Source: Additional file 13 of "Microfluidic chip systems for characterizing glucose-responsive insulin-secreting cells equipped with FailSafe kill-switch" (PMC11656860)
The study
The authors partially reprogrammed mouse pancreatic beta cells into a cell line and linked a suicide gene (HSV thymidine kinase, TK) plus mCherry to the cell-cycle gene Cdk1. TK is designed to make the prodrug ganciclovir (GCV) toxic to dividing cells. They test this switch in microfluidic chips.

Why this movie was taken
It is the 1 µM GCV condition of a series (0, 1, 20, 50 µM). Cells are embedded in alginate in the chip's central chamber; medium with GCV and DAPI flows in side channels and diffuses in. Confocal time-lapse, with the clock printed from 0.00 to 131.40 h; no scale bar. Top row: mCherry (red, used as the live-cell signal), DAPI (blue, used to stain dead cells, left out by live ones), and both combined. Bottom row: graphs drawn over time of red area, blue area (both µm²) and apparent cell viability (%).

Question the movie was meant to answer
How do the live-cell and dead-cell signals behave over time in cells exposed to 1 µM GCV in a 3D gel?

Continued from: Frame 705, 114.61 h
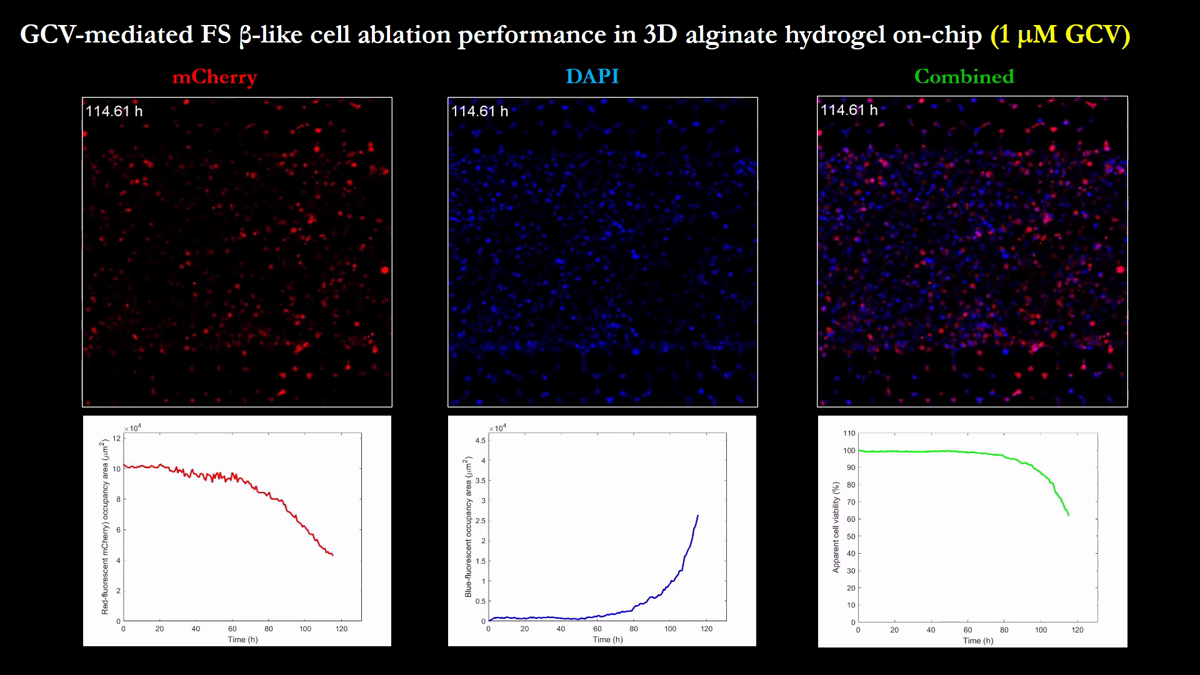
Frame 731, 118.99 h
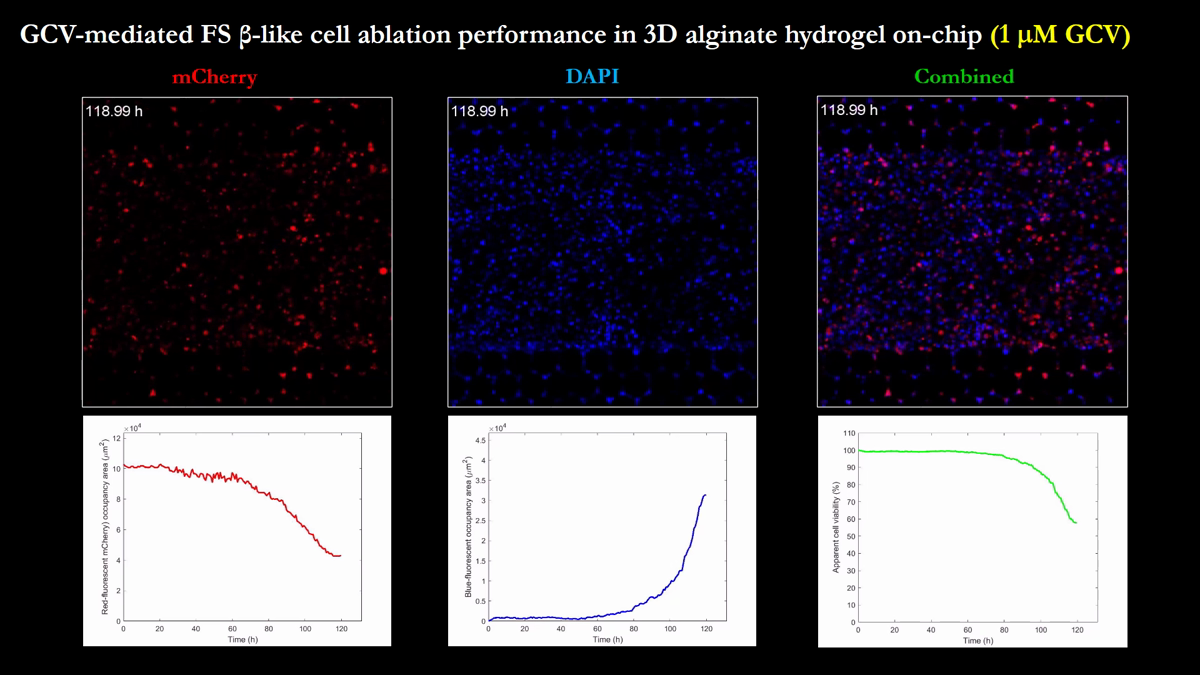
The population is still losing live-cell signal quickly, although the plotted mCherry area hides it. That trace barely moves, from about 4.4 to 4.3 × 10⁴ µm², yet clearly bright mCherry signal falls by about a quarter, in both halves of the gel and in the lattices. The graph probably counts dim cells with a permissive threshold, so fading cells can keep their area. Cells keep their sharpness and DAPI brightens at the same time, so defocus is unlikely.

Membranes fail in parallel. DAPI area climbs from about 2.6 to 3.1 × 10⁴ µm², and its slight flattening in the last hour is not matched by the nuclei, which go on staining steadily. Both new nuclei and brightening old ones contribute. The DAPI gain therefore need not come only from a backlog: cells losing mCherry now may also be becoming leaky.

Bright cells persist mainly where DAPI is sparser. They may have stopped cycling and so avoided GCV incorporation, or express too little TK despite visible mCherry, but they too are declining. Apparent viability falls to about 57-58%; because it uses the flat mCherry area, it probably understates the change in live-cell signal.

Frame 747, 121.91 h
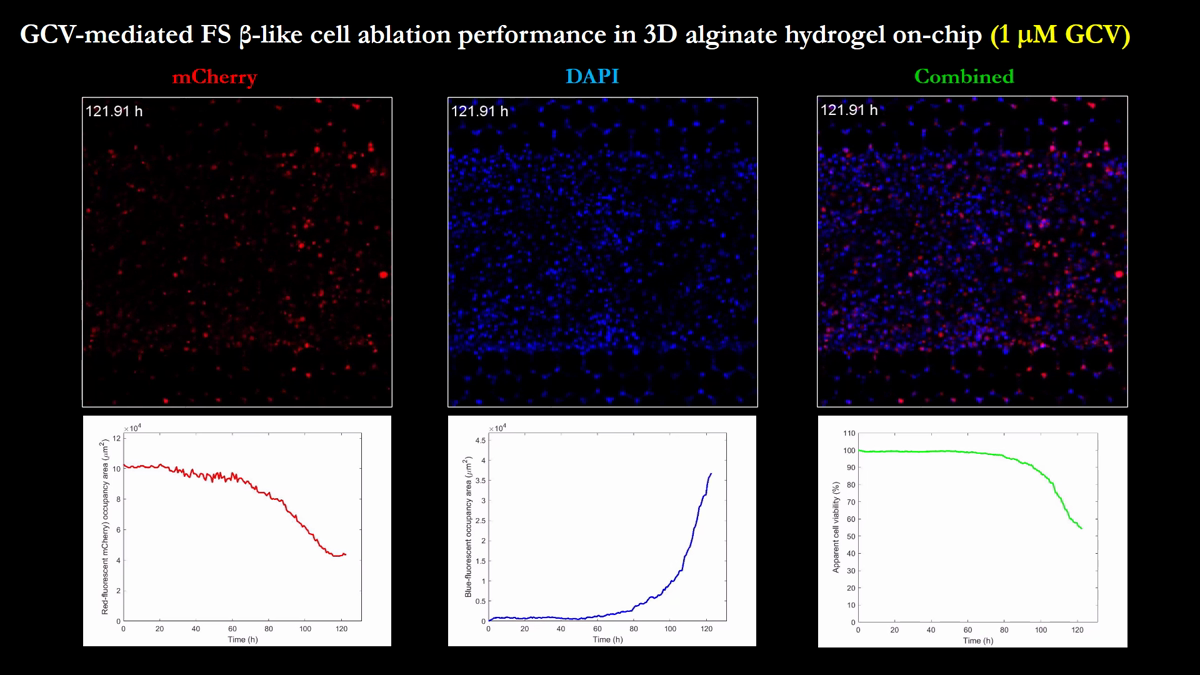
Live-cell signal keeps collapsing while more membranes fail. Plotted mCherry area reads a level 4.3-4.4 × 10⁴ µm², but clearly bright mCherry signal drops by another quarter in under 3 h, so the flat trace shows neither stable survival nor regrowth. DAPI area climbs from about 3.15 to 3.65 × 10⁴ µm², somewhat faster per hour than before, as nuclei stain across both halves of the gel.

The loss is uneven. Bright cells nearly vanish from the DAPI-rich half, while the opposite half fades more slowly and now holds most of them. Both signals shift together by a few micrometre-scale steps of the whole field, as they have at other times, but cells stay sharp, so the shift does not account for the fading. Loss of soluble mCherry through failing membranes is a likely cause; reduced expression in cells that are still intact could add to it.

Apparent viability slips to about 55%. Since area counts faint and bright cells alike above its threshold, leaky cells that retain a little mCherry probably still count as live. The remaining bright cells may be slow-cycling, low in TK or better supplied, but their number is falling.

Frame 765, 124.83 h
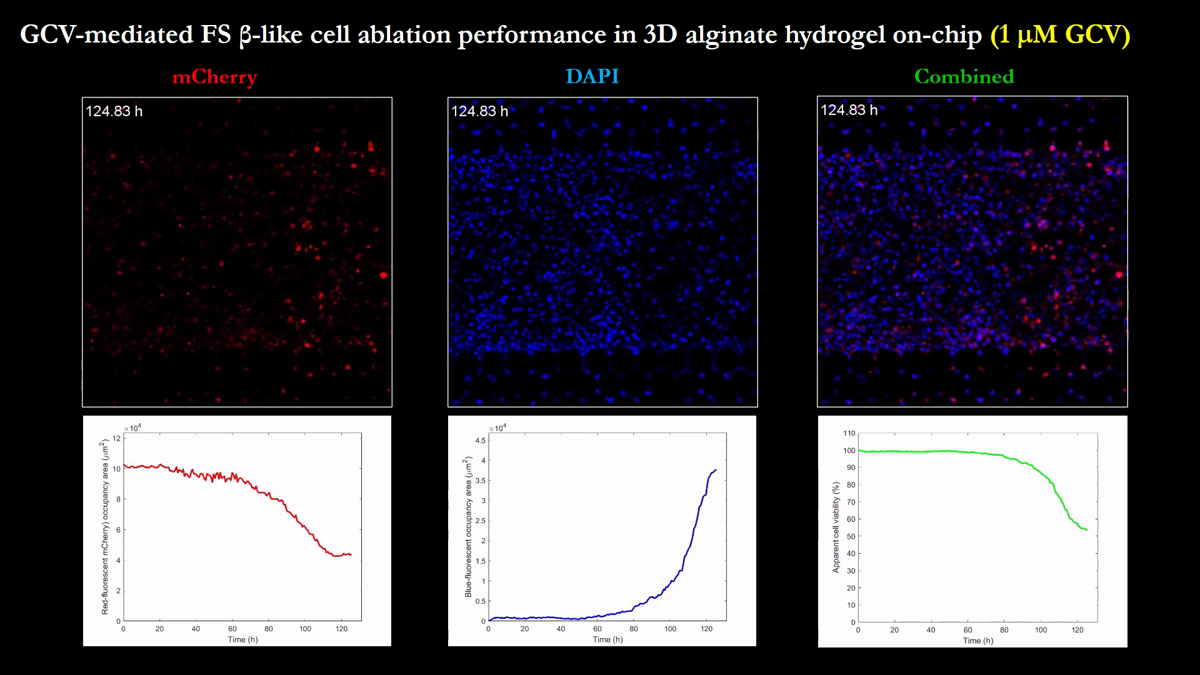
Cells go on leaking and fading, although both plotted areas suggest a halt. DAPI trace rises only from about 3.65 to 3.75 × 10⁴ µm², but stained area above a fixed brightness grows by over a quarter, with new nuclei appearing as fast as before and old ones brightening. The trace probably saturates because its threshold already includes faint nuclei and crowded ones merge. It is therefore weak evidence that the supply of dying cells is running out.

Plotted mCherry area holds near 4.4 × 10⁴, while clearly bright mCherry signal falls by about a fifth. In the flanking lattices, cells that were bright dim one after another as nuclei there stain, leaving roughly a third fewer bright-cell signals than at the last time point. This gradual loss, in cells that stay sharp and in place, fits soluble mCherry escaping through failing membranes better than a focus shift.

Bright cells remain mainly in the DAPI-sparser half of the central gel, where total signal hardly changes over these 3 h. They fit a slowly cycling or low-TK remainder, though nothing here measures cycling or TK. Apparent viability eases to about 54%.

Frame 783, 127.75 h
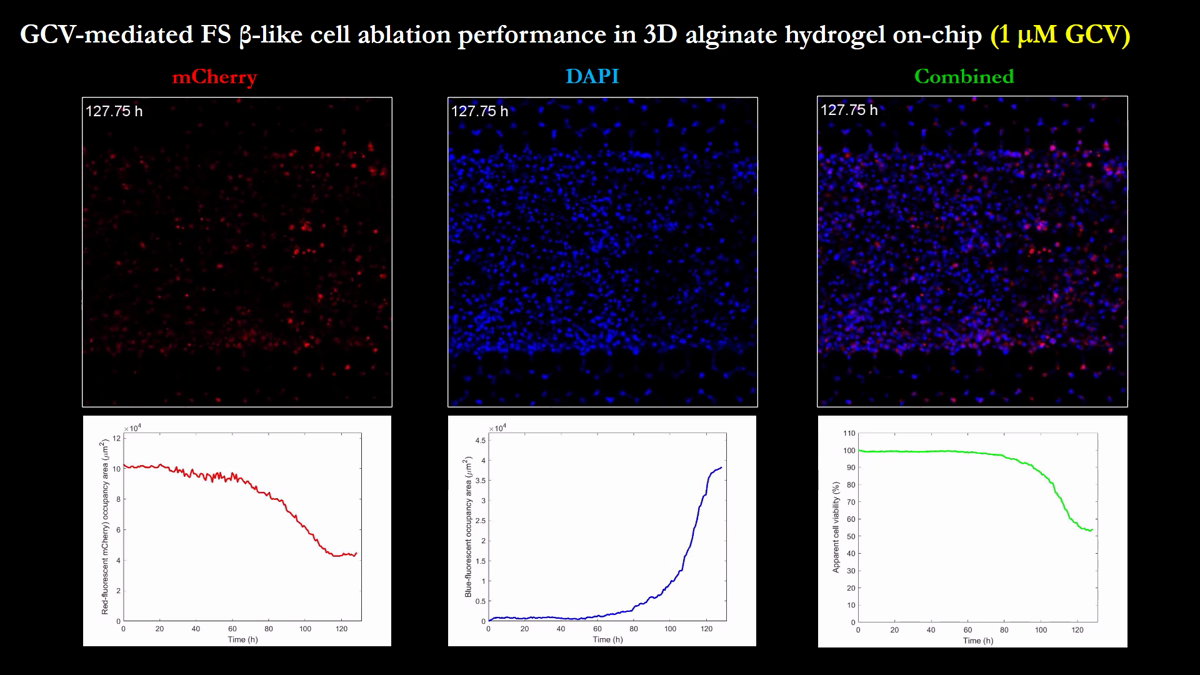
Live-cell signal approaches a dim floor while dead nuclei continue to gain DAPI. The plotted areas are nearly flat, DAPI near 3.8 × 10⁴ µm² and mCherry near 4.4 × 10⁴, with apparent viability about 54%. The nuclei themselves keep staining, however: stained area above a fixed brightness rises by about a fifth, mainly as existing nuclei brighten and partly as new ones appear. This is not yet a plateau in membrane failure or dye loading.

Total clearly visible mCherry no longer falls, but the brightest cells do, losing well over a third of their signal area. Meanwhile a weak mCherry-channel signal rises where DAPI is strongest, along the gel edge and in the DAPI-rich half. It is probably residual mCherry, red autofluorescence or DAPI spillover in dead cells, so level mCherry area is not evidence of stable survivors.

Near 127 h one large, very bright cell within the gel abruptly shrinks to a small, dimmer remnant while its neighbours are unchanged. That fits lysis of a single cell, or its release from the imaged plane, rather than a field-wide focus or intensity shift. The few bright cells left could still be slowly cycling or low in TK.

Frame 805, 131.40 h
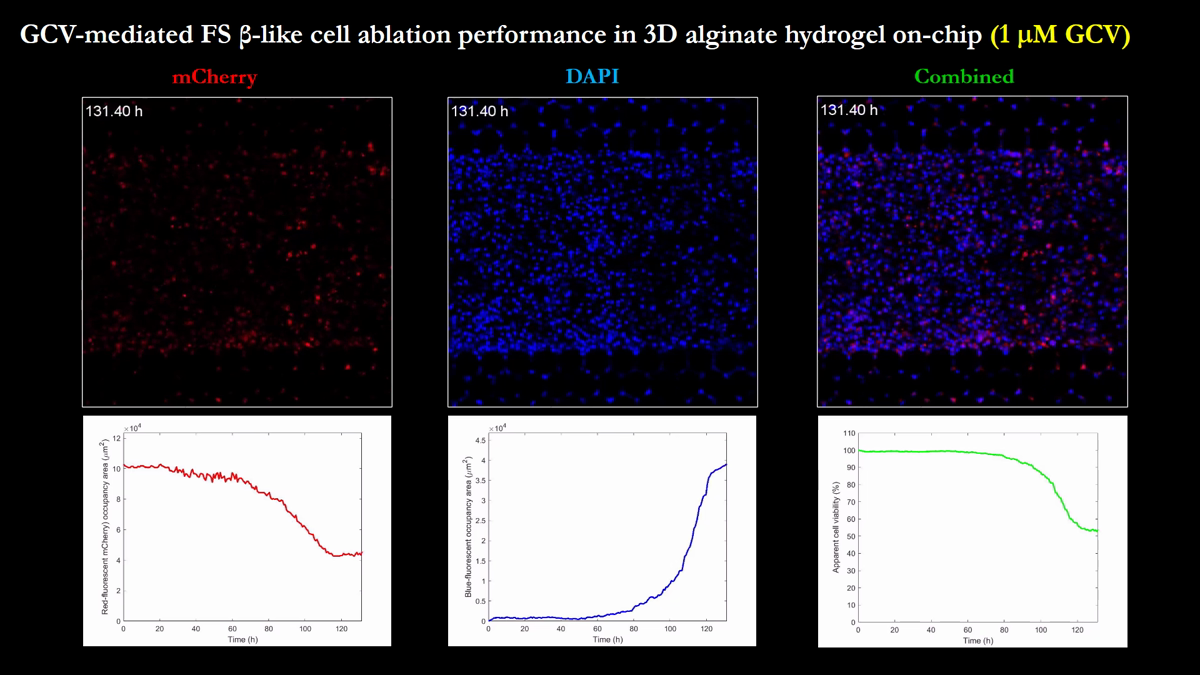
The population ends with few brightly mCherry-positive cells and a slowing rise in stained nuclei. Plotted DAPI area creeps from about 3.8 to 3.9 × 10⁴ µm². New nuclei now appear at roughly half their previous rate, the first sign in the cells themselves that membrane failure is easing, though existing nuclei still brighten.

Plotted mCherry area stays near 4.4-4.5 × 10⁴, but the brightest signal falls by nearly half again, including a cluster in the DAPI-sparser half. The dim signal that replaces it lies largely over DAPI-stained nuclei: about two thirds of clearly visible mCherry area now overlaps them, against less than half by chance. Of the cells bright at 114.61 h, only about one in eight remains bright. The level trace therefore seems to count dead cells with residual or spilled-over signal.

Apparent viability settles near 53%, with about 43% of the starting plotted area, yet neither is a surviving-cell count. The no-GCV chip ends near 97%, and the 20 and 50 µM chips near 20% and 15%, so slow, dose-dependent GCV killing is well supported, with one chip shown per dose. Regrowth after GCV removal would show whether any remaining cell is viable.

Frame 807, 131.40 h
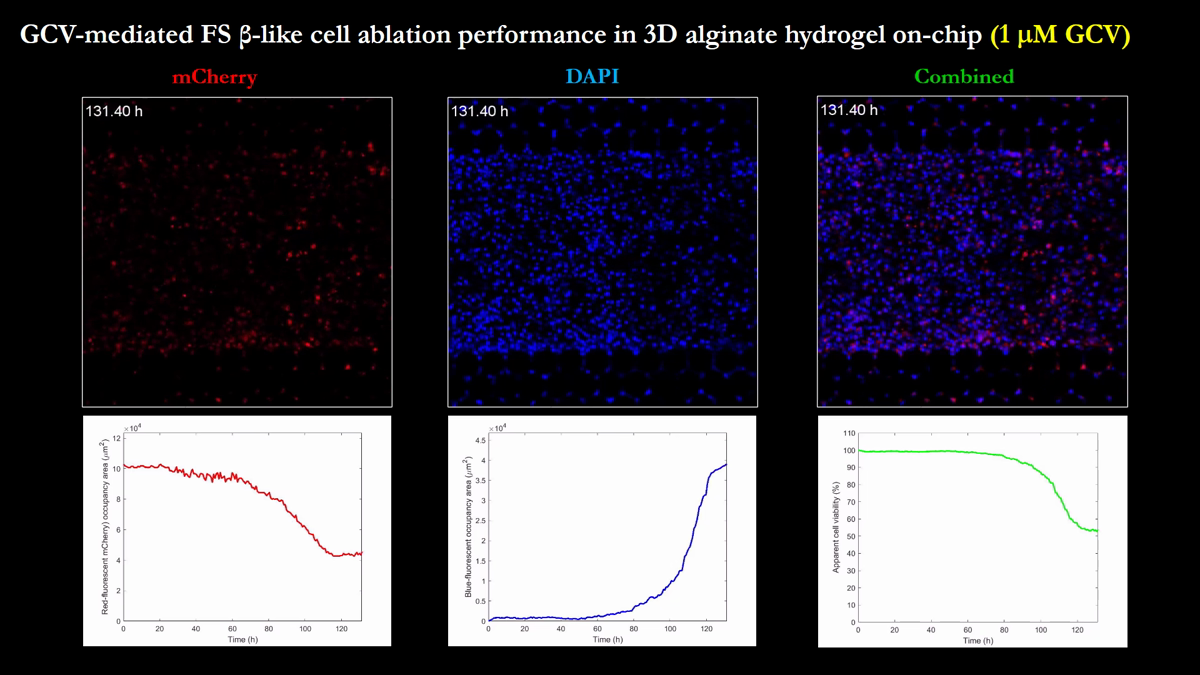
The cell population shows no further change because no experimental time has passed: the clock stays at 131.40 h, and the mCherry cells, DAPI-stained nuclei and all three traces match the previous view. This held final time point therefore adds no evidence that the remaining cells are stable. The recording stops while DAPI area is still creeping up at about 3.9 × 10⁴ µm² and mCherry area is level near 4.4-4.5 × 10⁴, so whether the remaining mCherry cells would persist, regrow or slowly become leaky is still unknown.

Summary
These beta-like cells couple TK and mCherry to Cdk1, so cells engaging the division machinery should become able to activate GCV. In other work, activated GCV is built into DNA and stops its elongation, killing mainly proliferating cells (PMC8685296, PMC4419602); DAPI enters once membranes fail.

Plotted mCherry area held near 10 × 10⁴ µm² until about 24 h, then slipped to 9.1 by 66 h, while DAPI stayed low until 50-55 h. In the central gel, bright mCherry signal had already fallen nearly 40% by 50 h, while cells in the flanking lattices stayed bright until about 98 h. Decline then accelerated: by 108.77 h mCherry had halved to 4.9 × 10⁴ and DAPI reached 1.7 × 10⁴. From about 115 h the mCherry trace levelled at 4.3-4.5 × 10⁴, but the cells did not: bright mCherry signal halved again by 125 h, and what remained was dim and largely over DAPI-stained nuclei. DAPI area reached 3.65 × 10⁴ by 122 h and 3.9 × 10⁴ at 131.40 h, while nuclei went on brightening. Apparent viability ended near 53%.

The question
At 1 µM GCV, live-cell signal is stable for about a day, fades slowly, then falls steeply; dead-cell signal rises from 50-55 h and surges after about 105 h. The final plateau in plotted mCherry is not a surviving fraction, because bright cells keep disappearing (compare 114.61, 124.83 and 131.40 h). Only about one in eight cells bright at 114.61 h is still bright at the end, so 53% probably overstates survival; the ratio also compares nuclear with whole-cell area.

The companion chips support GCV as the cause. Without GCV, a much denser gel increases its mCherry area slightly and ends near 97% viability, so crowding alone does not kill. Viability falls earlier and further at 20 µM (near 20%) and 50 µM (near 15%). One chip is shown per dose, and plotted areas differ in scale, so only relative changes compare well.

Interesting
1. Death is uneven along the gel: by 124.83 h DAPI crowds one half and the last bright mCherry cells lie in the other. Local supply, cell density or cycling could differ. The pattern is clear, its cause uncertain. Reverse the flow, map oxygen and label S phase with EdU, with and without GCV.

2. Central mCherry fades long before DAPI rises, while lattice cells keep theirs, so bleaching or defocus fits poorly. The brightest cells also dim somewhat without GCV, but central signal area barely falls there. Dying cells may fade before leaking, or arrest may lower the reporter. I am confident of the lag, moderately of slow death. Track single cells with a caspase reporter and a constitutive fluorophore.

3. The mCherry trace goes flat just as bright cells vanish, and late weak signal rises where DAPI is strongest. Residual mCherry, autofluorescence or DAPI spillover in dead cells could each do this; which one is a guess. Image unlabelled dead cells and DAPI-only controls, score viability per cell, then wash out GCV and test regrowth.

